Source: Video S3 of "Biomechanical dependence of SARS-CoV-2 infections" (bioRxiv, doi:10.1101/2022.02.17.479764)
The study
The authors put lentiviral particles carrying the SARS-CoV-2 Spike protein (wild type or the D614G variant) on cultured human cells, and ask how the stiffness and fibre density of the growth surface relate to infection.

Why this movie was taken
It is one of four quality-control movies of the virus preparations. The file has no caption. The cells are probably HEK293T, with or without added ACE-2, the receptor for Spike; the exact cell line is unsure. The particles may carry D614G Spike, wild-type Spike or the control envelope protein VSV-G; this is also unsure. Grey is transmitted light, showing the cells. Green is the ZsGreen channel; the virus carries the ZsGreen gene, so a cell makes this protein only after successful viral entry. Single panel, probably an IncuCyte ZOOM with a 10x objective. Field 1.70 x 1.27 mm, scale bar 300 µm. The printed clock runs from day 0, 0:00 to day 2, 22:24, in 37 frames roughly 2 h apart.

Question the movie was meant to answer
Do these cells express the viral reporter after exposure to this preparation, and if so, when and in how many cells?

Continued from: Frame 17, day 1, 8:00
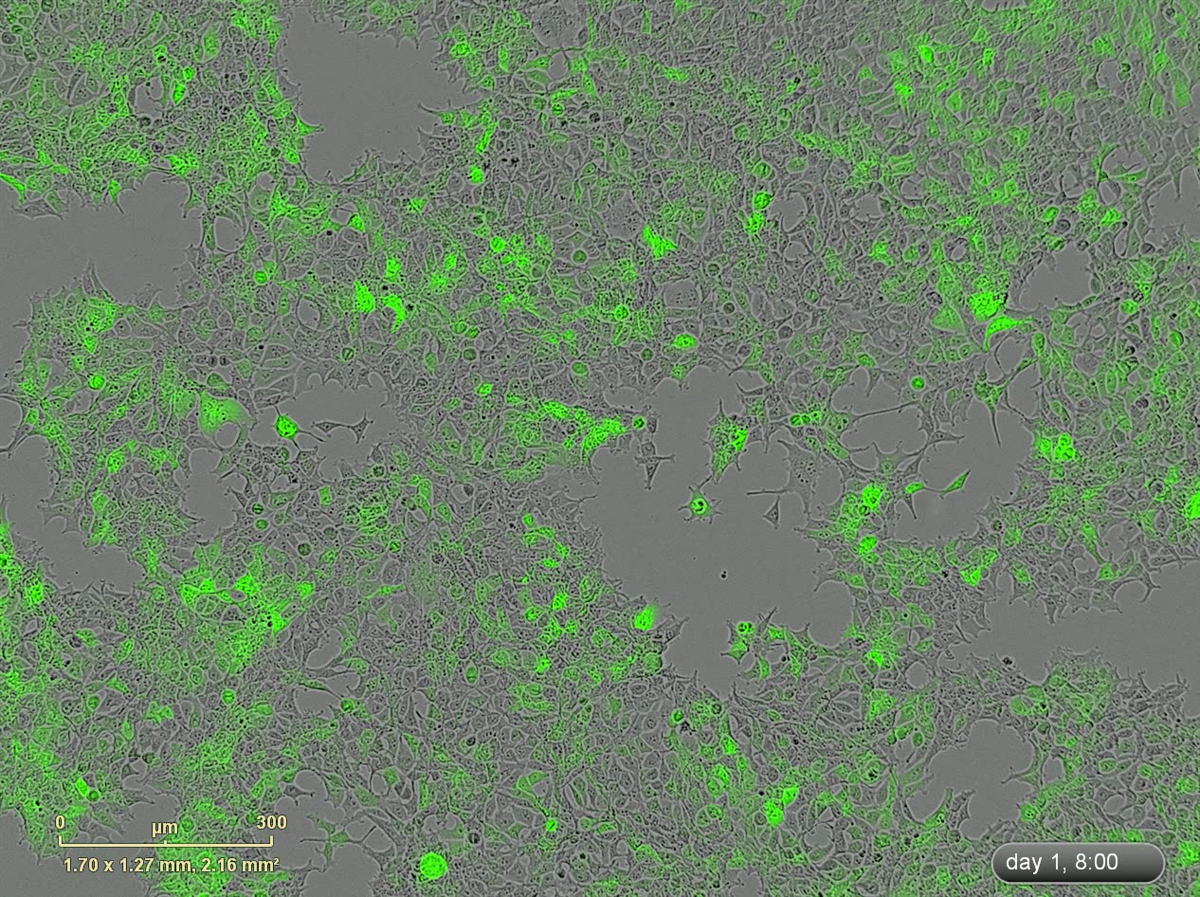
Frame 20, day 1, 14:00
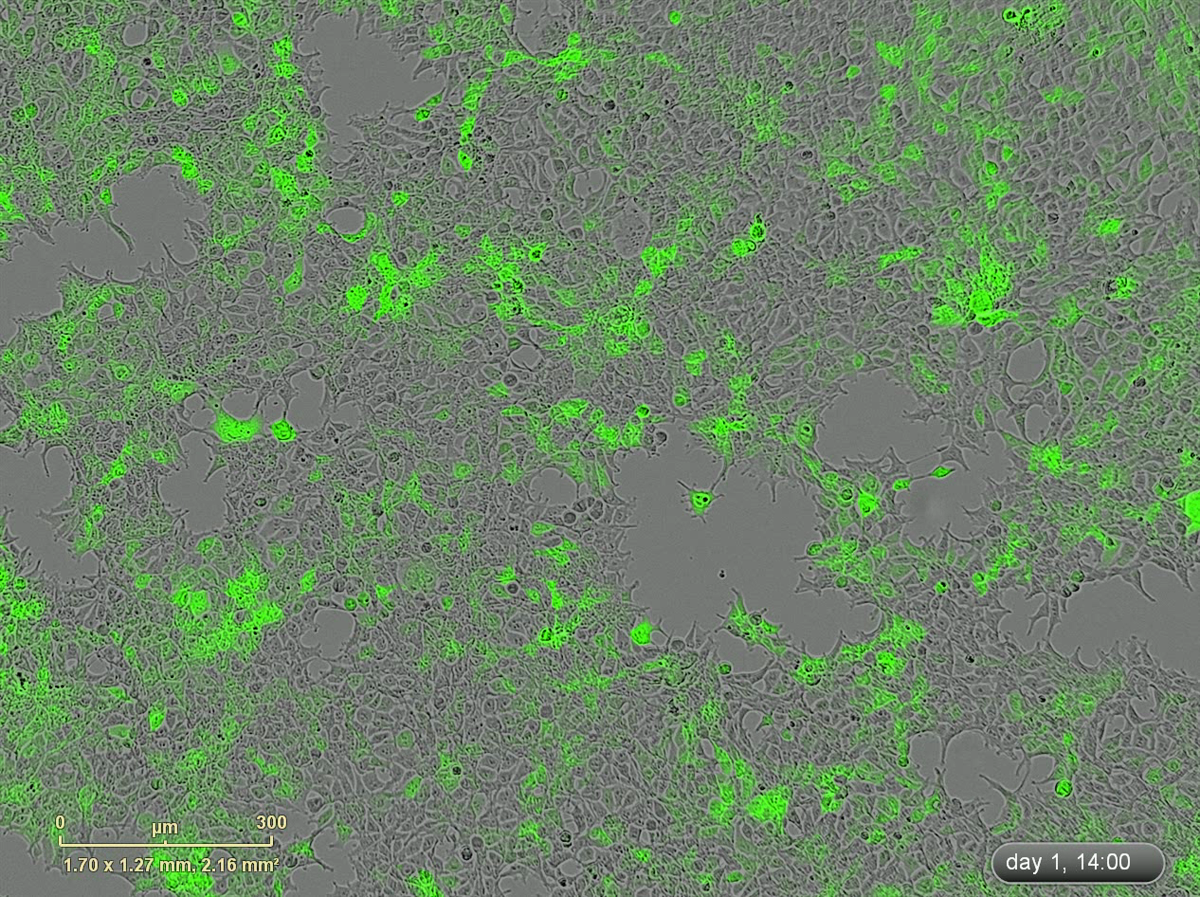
The culture is approaching confluence, and ZsGreen is becoming patchier: bright groups intensify while much of the lower central sheet looks dimmer. The lower-left patch and the cluster in the upper right sheet both brighten, probably through continued accumulation, crowding and inheritance of the vector by daughters. Division could be diluting ZsGreen in weak expressers, especially if their vector DNA never integrated, but changing background or focus could also contribute.

Unlabelled cells are still dividing, shown by new rounded, dark doublets beside the central gap. The small positive cluster there has been absorbed into the advancing upper sheet. In the left gap, cells advance from the right until the dark pair is no longer distinguishable; its fate, including later expression, can no longer be followed. The tethered positive cell stays rounded beside a large bright mass that has become more compact.

The giant bright body loses its ball shape by 12:00 and now forms a weaker patch at the field margin. Re-spreading, division or partial breakdown could explain this, so its compact state was not permanent.

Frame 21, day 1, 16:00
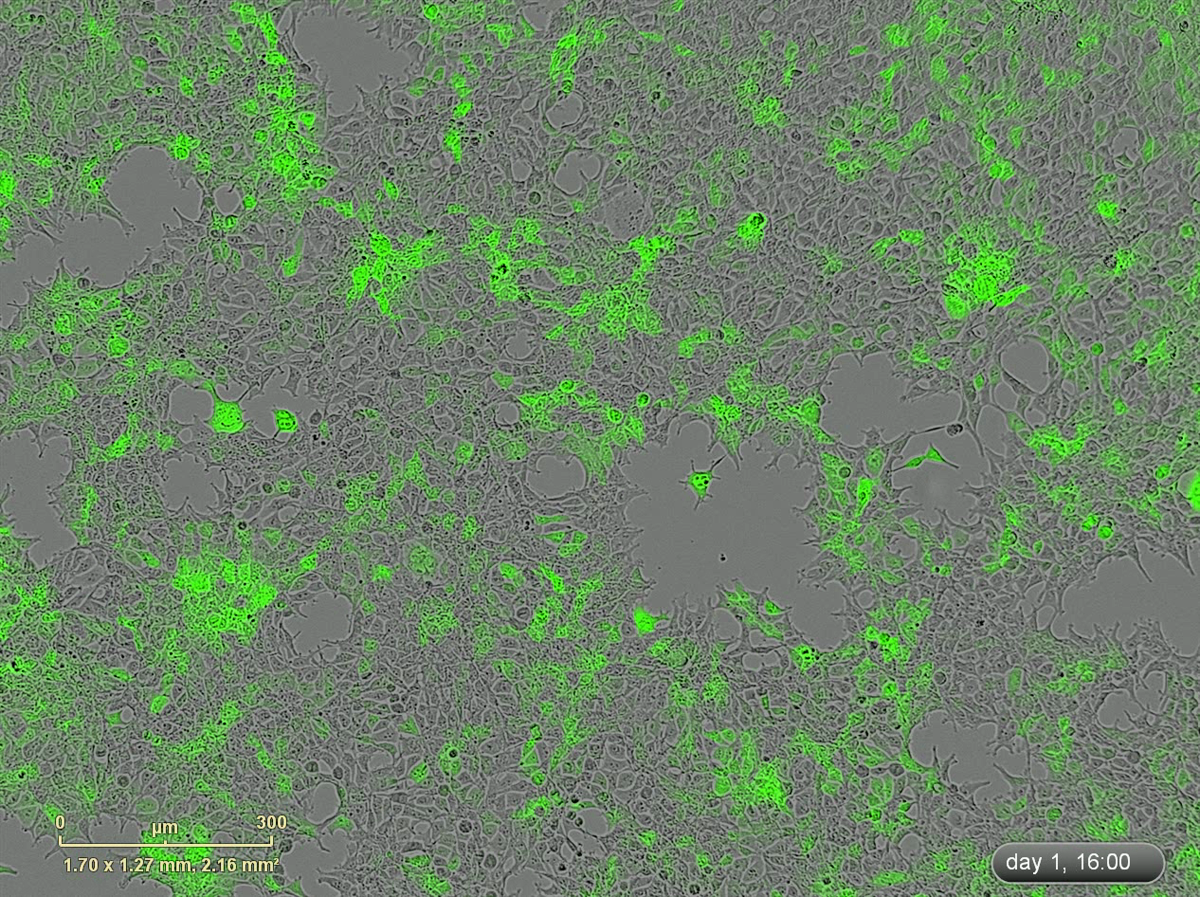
Sheet closure is partly reversing, probably because crowded cells pull on one another as they change shape. In the left gap, the cell strand between two openings gives way and they merge. The large ZsGreen-positive mass there draws in to a compact body about 45 µm across, held by thin processes. The hole beside the central gap also widens, yet a small hole rimmed by positive cells in the upper left closes, so this is local remodelling, not general detachment.

The dark rounded doublets near the central gap have flattened into elongated cells without evident ZsGreen, supporting completed division of unlabelled cells. The positive cell within the gap has lost its long link to the sheet above and become more compact.

Positive patches in the lower central sheet stand out again, so the dimming I noted at 14:00 was probably partly focus or background; it is weak evidence for dilution. Strong clusters persist among many dark cells.

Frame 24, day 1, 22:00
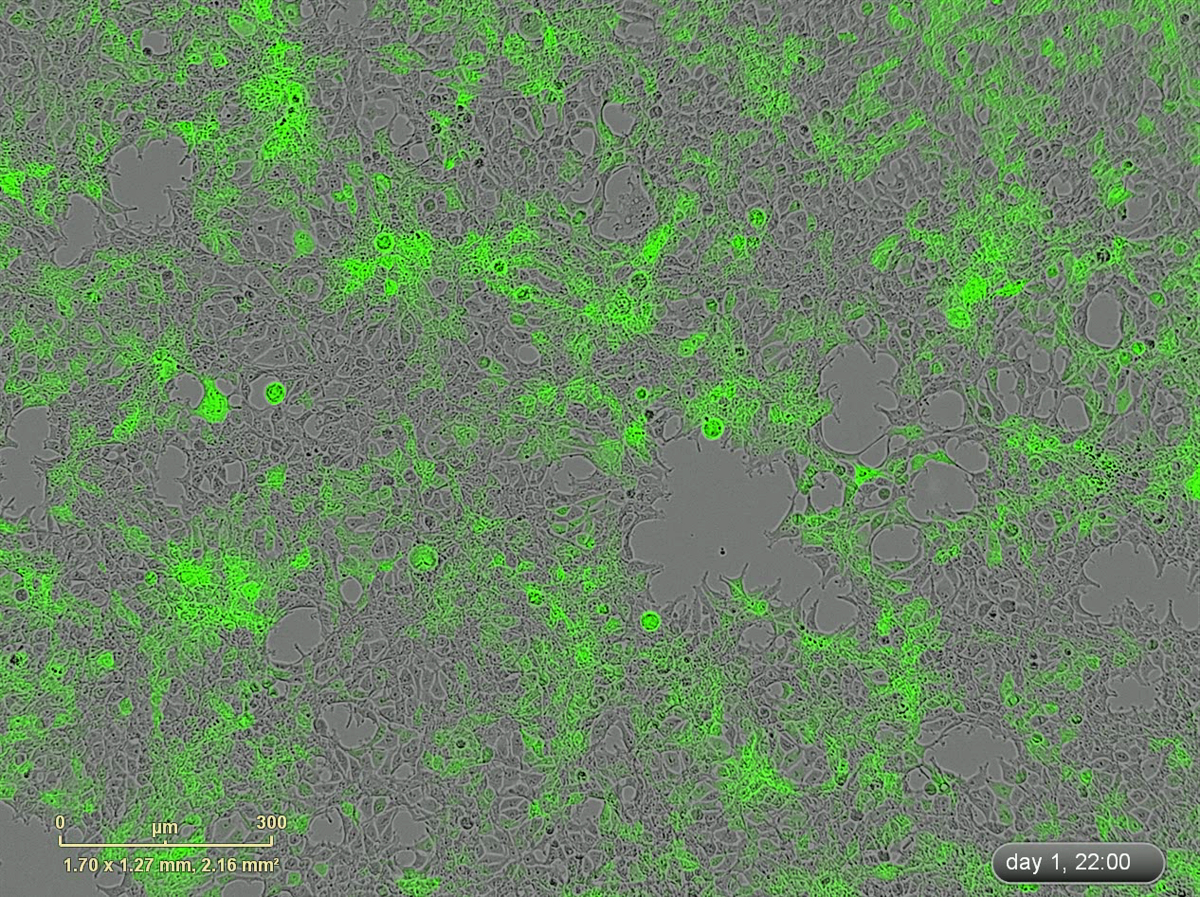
Several strongly ZsGreen-positive cells have withdrawn their processes and become smooth spheres, and some stay that way too long for an ordinary division. One in the upper-left bright cluster is round from 18:00 to 22:00; the formerly tethered cell of the left gap is spherical by 20:00, still so at 22:00, and now sits in its own small hole. HEK293-type cells usually complete mitosis in about an hour. At roughly 30 to 40 µm across, these cells are also large, so they may be polyploid or fused cells stalled in mitosis, or cells losing adhesion before death. Nuclei cannot be counted. Their large neighbour in the left gap remains anchored and stretched.

The retraction I noted at 16:00 was temporary: cells bridge the upper-left gap, nearly fill the one along the top margin, and divide the right-hand opening into smaller holes whose smooth rims suggest tension. ZsGreen clearly rises again: away from the field margins, the positive area grows from about a quarter to over a third since 16:00, much of it in the lower central sheet. Established cells probably keep accumulating reporter, though dark areas persist.

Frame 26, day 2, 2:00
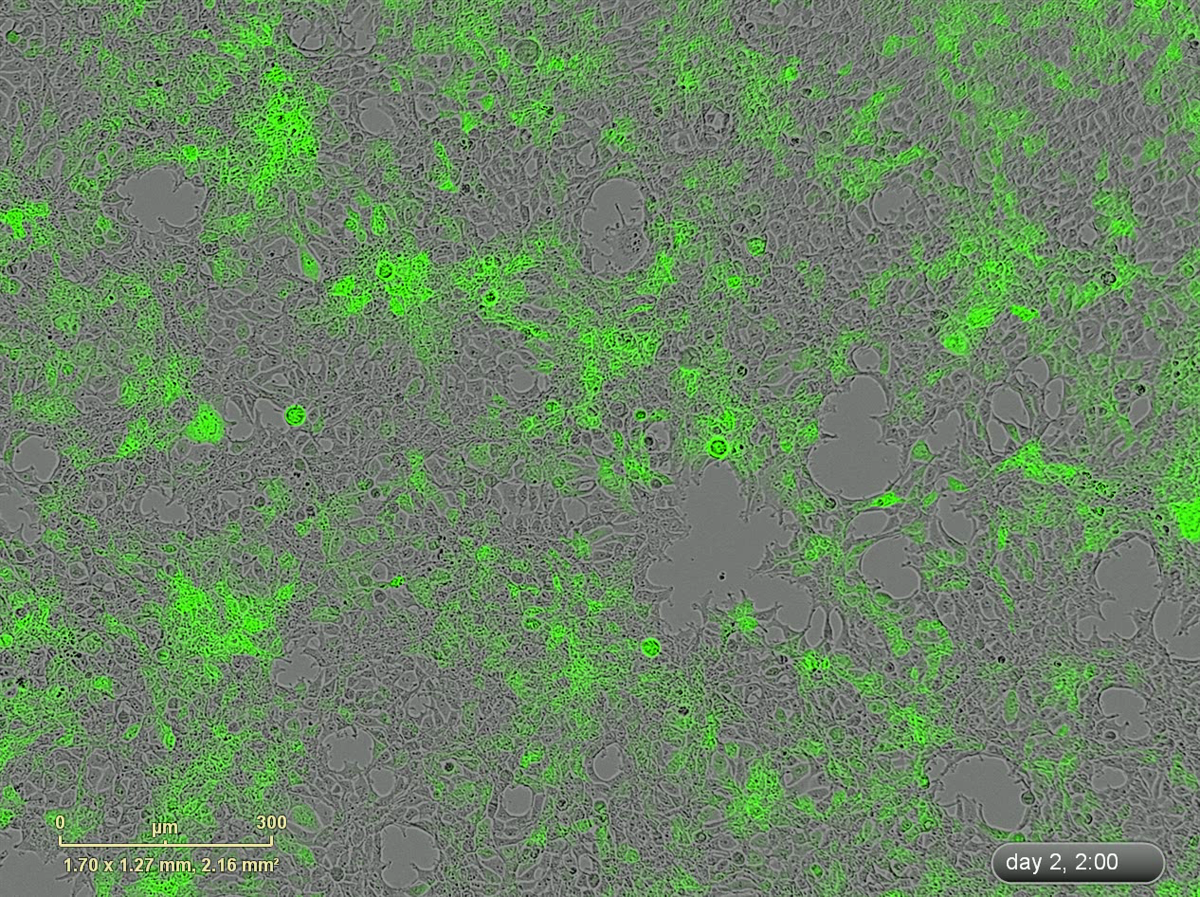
The persistently rounded ZsGreen-positive cells are now even harder to explain as ordinary mitoses. The sphere in the upper-left cluster has stayed round for about 8 h and the one in the left gap for about 6 h; two more, above and below the central gap, also remain round. Their retained ZsGreen argues against membrane rupture, since a lysed cell would probably leak it. Prolonged mitotic arrest or weakened adhesion remains plausible. By contrast, the large sphere right of the lower-left patch disappears within 2 h, through division, re-spreading or detachment. The large positive mass in the left gap becomes compact again, so its shape still alternates.

The sheets keep sealing while under tension: cells narrow the central and upper-left gaps and fill a side opening, but several small smooth-rimmed holes open or widen lower down. ZsGreen shows no clear overall rise, and extensive dark areas remain between the positive clusters, so confluence has not made expression universal.

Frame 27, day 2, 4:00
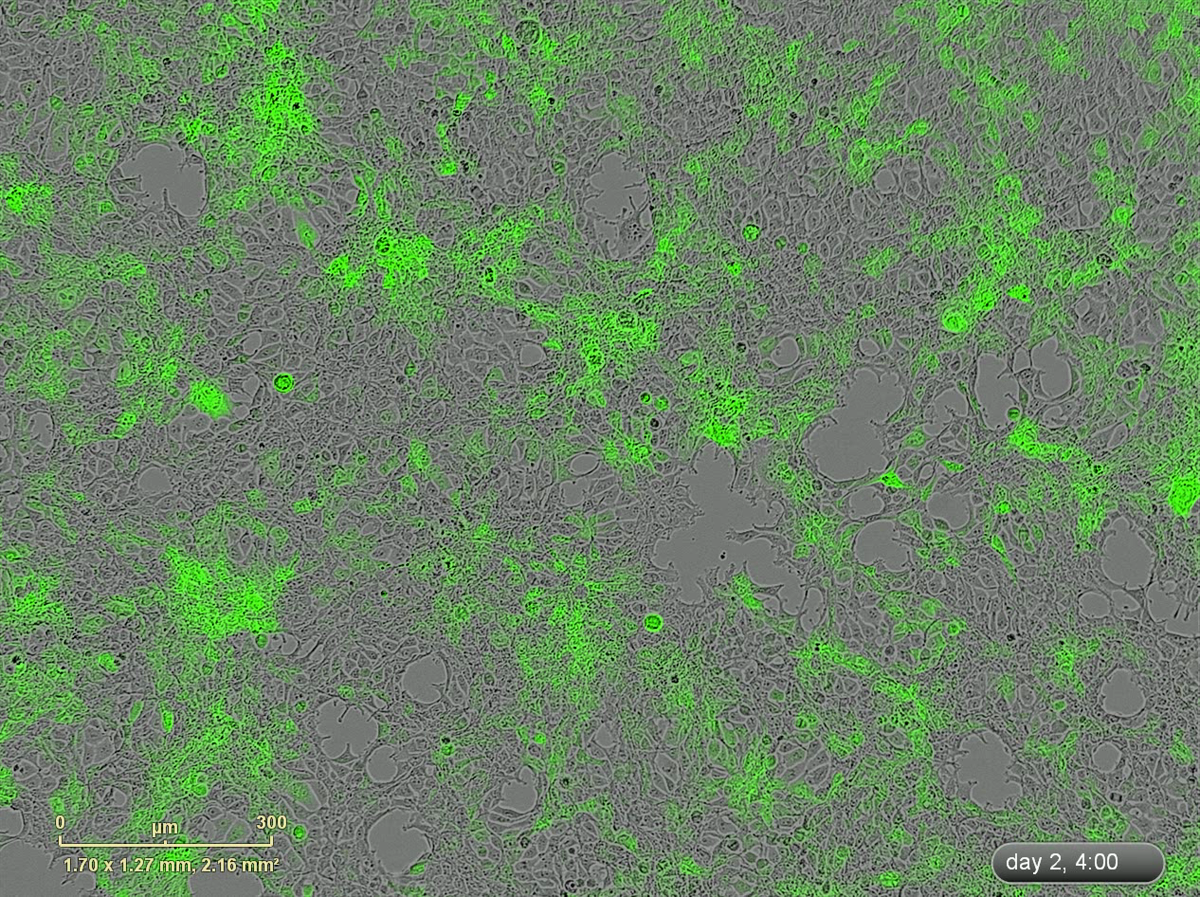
At least one of the rounded ZsGreen-positive cells has now come out of its rounded state. Above the central gap, the sphere is replaced by a flat, bright, irregular patch, so it probably re-spread or divided, though daughters cannot be counted. Prolonged rounding therefore need not end in detachment. The left-gap cell has now been spherical for about 8 h and the one in the upper-left cluster for about 10 h, while the sphere below the central gap also persists. All three retain ZsGreen, but dark internal clumps show in the first two and in a third rounded cell nearby. These could be condensed chromatin, vacuoles or early death; the image cannot separate them.

Around the left-gap sphere, cells close its hole, and the large positive mass loosens into a more spread body with a frayed edge. Cells also bridge an arm of the central gap, while a smooth-rimmed hole opens lower left, so sealing and tension still compete. ZsGreen shows no clear overall rise.

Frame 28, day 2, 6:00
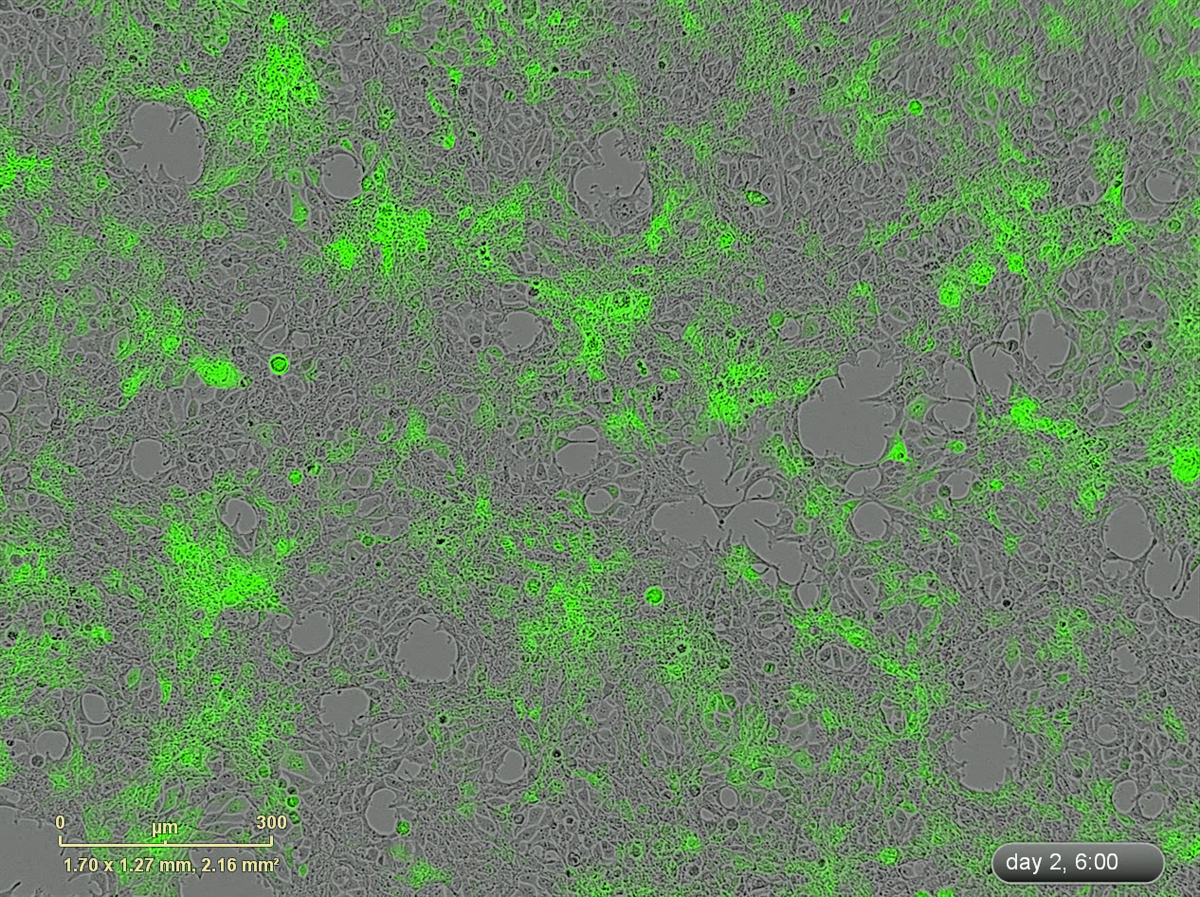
New holes now open where the sheet had been continuous, while cells seal others at about the same rate, so open surface stays near 3% of the field. Smooth-rimmed holes open beside the upper-left cluster and above and below the lower-left patch, and others widen, probably because contractile, crowded cells pull apart where contact or adhesion is weak. Without widespread debris, local cell death seems a weaker explanation. Cells still bridge the central gap, splitting it with thin strands, and shrink a hole to its right.

The sphere in the upper-left cluster has been replaced by irregular, bright cells, and the rounded cell nearby has also lost its round outline. This favours re-spreading or late division for some long-rounded cells, though detachment remains possible. The left-gap sphere, round for about 10 h, and the one below the central gap persist with ZsGreen retained. Between the left-gap sphere and the lower-left patch, a flat positive cell appears to have become two small, rounded bodies; division is likely, but early fragmentation is possible. ZsGreen shows no clear overall rise, and dark areas remain.

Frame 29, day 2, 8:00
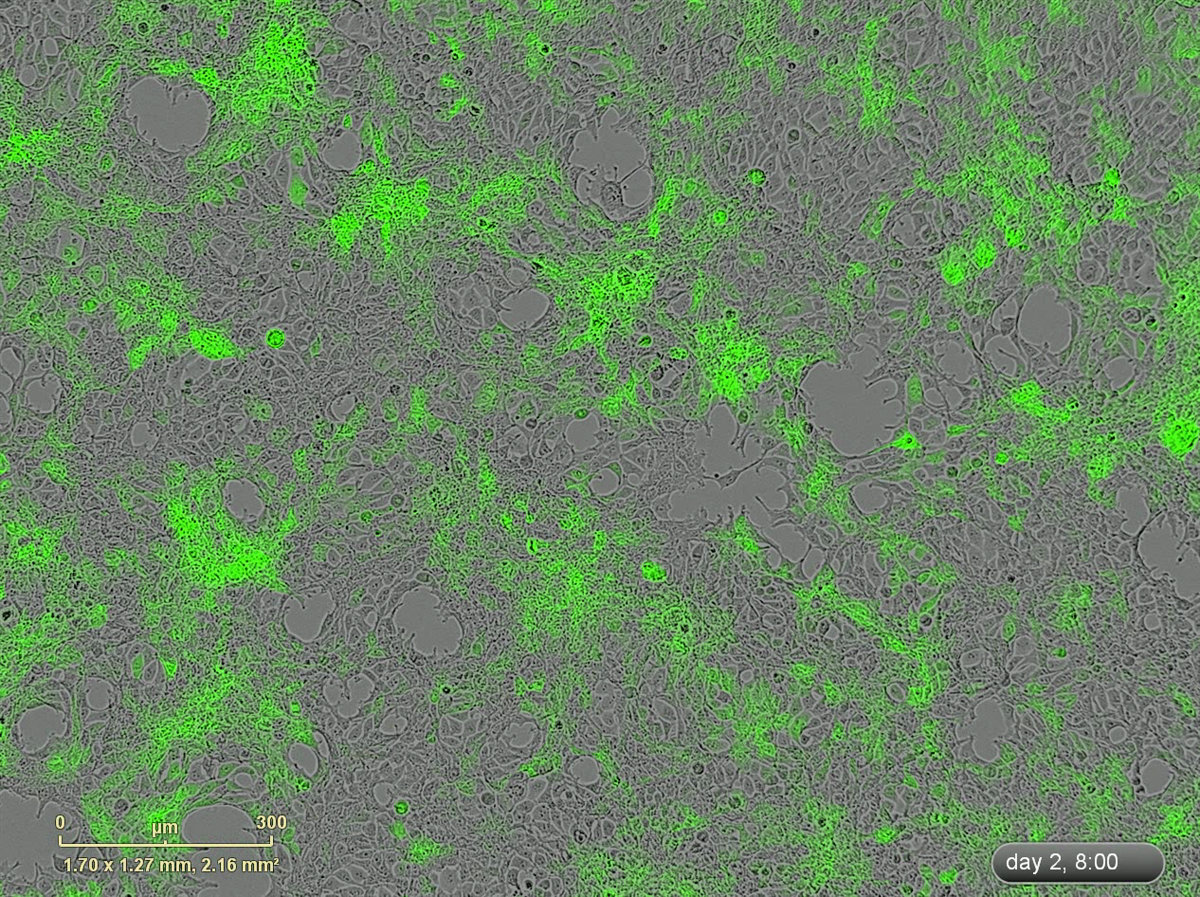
Cells seal and pull apart in near balance, with open surface still about 3% of the field even though single holes change fast. Cells narrow the large lower-right hole, probably by spreading in from its rim, while the hole in the upper part of the lower-left patch widens from about 50 to 60 µm. In the central gap, one thin strand gives way and two lower compartments merge, but the strand across the upper arm holds. Thin bridges there can be temporary or can last.

The two small rounded ZsGreen-positive bodies above the lower-left patch are replaced by a flat, attached patch of similar brightness. That fits daughters re-spreading after division and weakens fragmentation. The sphere below the central gap has become irregular, through division, re-spreading or early breakdown. The left-gap sphere has now been round for about 12 h and keeps its ZsGreen and dark internal clumps, so arrest or slow death remains likelier than normal mitosis. ZsGreen shows no clear overall rise.

